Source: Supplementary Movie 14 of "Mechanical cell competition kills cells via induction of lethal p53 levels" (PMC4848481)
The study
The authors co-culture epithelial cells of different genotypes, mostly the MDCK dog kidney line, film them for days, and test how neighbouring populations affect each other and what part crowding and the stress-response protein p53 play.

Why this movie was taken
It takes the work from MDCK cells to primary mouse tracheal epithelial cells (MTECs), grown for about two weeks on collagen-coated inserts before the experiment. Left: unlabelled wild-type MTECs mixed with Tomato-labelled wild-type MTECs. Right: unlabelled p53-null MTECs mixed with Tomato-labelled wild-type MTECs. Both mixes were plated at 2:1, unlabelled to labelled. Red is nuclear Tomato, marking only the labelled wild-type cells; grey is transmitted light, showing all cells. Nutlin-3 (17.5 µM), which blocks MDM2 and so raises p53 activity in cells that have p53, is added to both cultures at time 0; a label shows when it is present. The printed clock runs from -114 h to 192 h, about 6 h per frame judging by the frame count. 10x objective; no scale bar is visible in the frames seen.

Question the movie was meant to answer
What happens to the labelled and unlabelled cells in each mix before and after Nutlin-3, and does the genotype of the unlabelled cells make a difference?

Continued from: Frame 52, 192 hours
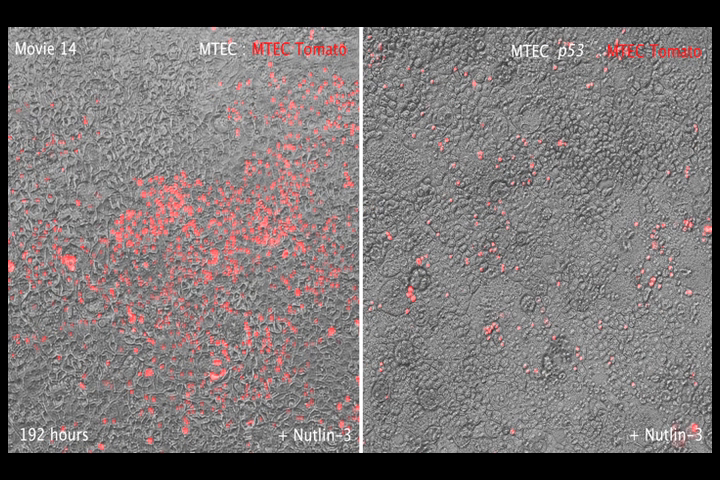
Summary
Airway epithelial cells share limited space, so one population can expand only as another shrinks. In both mixes, wild-type Tomato cells kept their patches and strings from -114 h to 0 h, with only local shedding, so p53-null neighbours had no visible advantage at baseline. Nutlin-3 should then raise p53 in every cell of the wild-type mix but only in the Tomato cells of the p53-null mix; p53 itself was not imaged. Beside p53-null cells, Tomato groups first drew together: from about 24 h they narrowed and broke into strings, while total Tomato nuclear area held until about 48 h. The lower group packed into a dense band by 60-66 h, then thinned by 84-90 h. From 48 h the number of Tomato nuclei fell at a roughly constant rate per remaining cell, halving about every 70 hours, with a possible plateau only after 180 h. About 600 resolved nuclei at 0 h became about 120 at 192 h, as scattered cells, strings and a knot within a continuous unlabelled sheet. Among wild-type neighbours, about 720-780 nuclei stayed resolved throughout and the dense patch persisted. Probably, raised p53 made Tomato cells sensitive to crowding, and p53-null cells occupied their space by division, spreading or both.

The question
The movie answers clearly what happens in these two fields: Tomato cells are roughly stable in both mixes before drug (-114 to 0 h), and after Nutlin-3 they fall by about four fifths beside p53-null cells but not beside wild-type cells (compare 54, 114 and 192 h in both mixes). The genotype of the unlabelled cells therefore makes a difference, and Nutlin-3 alone does not remove wild-type cells from an all-wild-type sheet. The mechanism is answered only partly. Compaction before loss and rounded masses that later leave suggest crowding and extrusion, but single deaths are not resolved. There is one field per mix, refocusing exaggerates some steps (notably 48-54, 90-96 and 168-174 h), and no undrugged p53-null mix was followed to 192 h.

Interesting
First, Tomato cells beside p53-null neighbours compact before they thin. In the lower group, covered ground fell by about a fifth from 54 to 66 h with no loss of Tomato nuclear area, and thinning followed. In the study's MDCK version, wild-type cells beside p53-null cells are likewise squeezed into dense strands before they dwindle. I am fairly sure of the order, not the cause. Track single nuclei with a live caspase reporter, and test whether caspase or ROCK inhibition spares them.

Second, a few Tomato cells survive to 192 h, including a compact knot and part of the right-hand string. Their persistence is clear; its reason is a guess. They may be a tolerant cell type, raise p53 less, feel less pressure, or simply not have been lost yet, since a steady chance of loss would also leave some. Stain for p53, p21 and basal, secretory and ciliated markers, and relate survival to local density.

Third, round spaces in the wild-type mix open and close repeatedly while its Tomato population holds, so this remodelling does not itself cause loss. They are probably fluid-filled domes, though cysts are possible; I am moderately sure. Confocal cross-sections, and blocking ion transport with ouabain or amiloride, would test this.

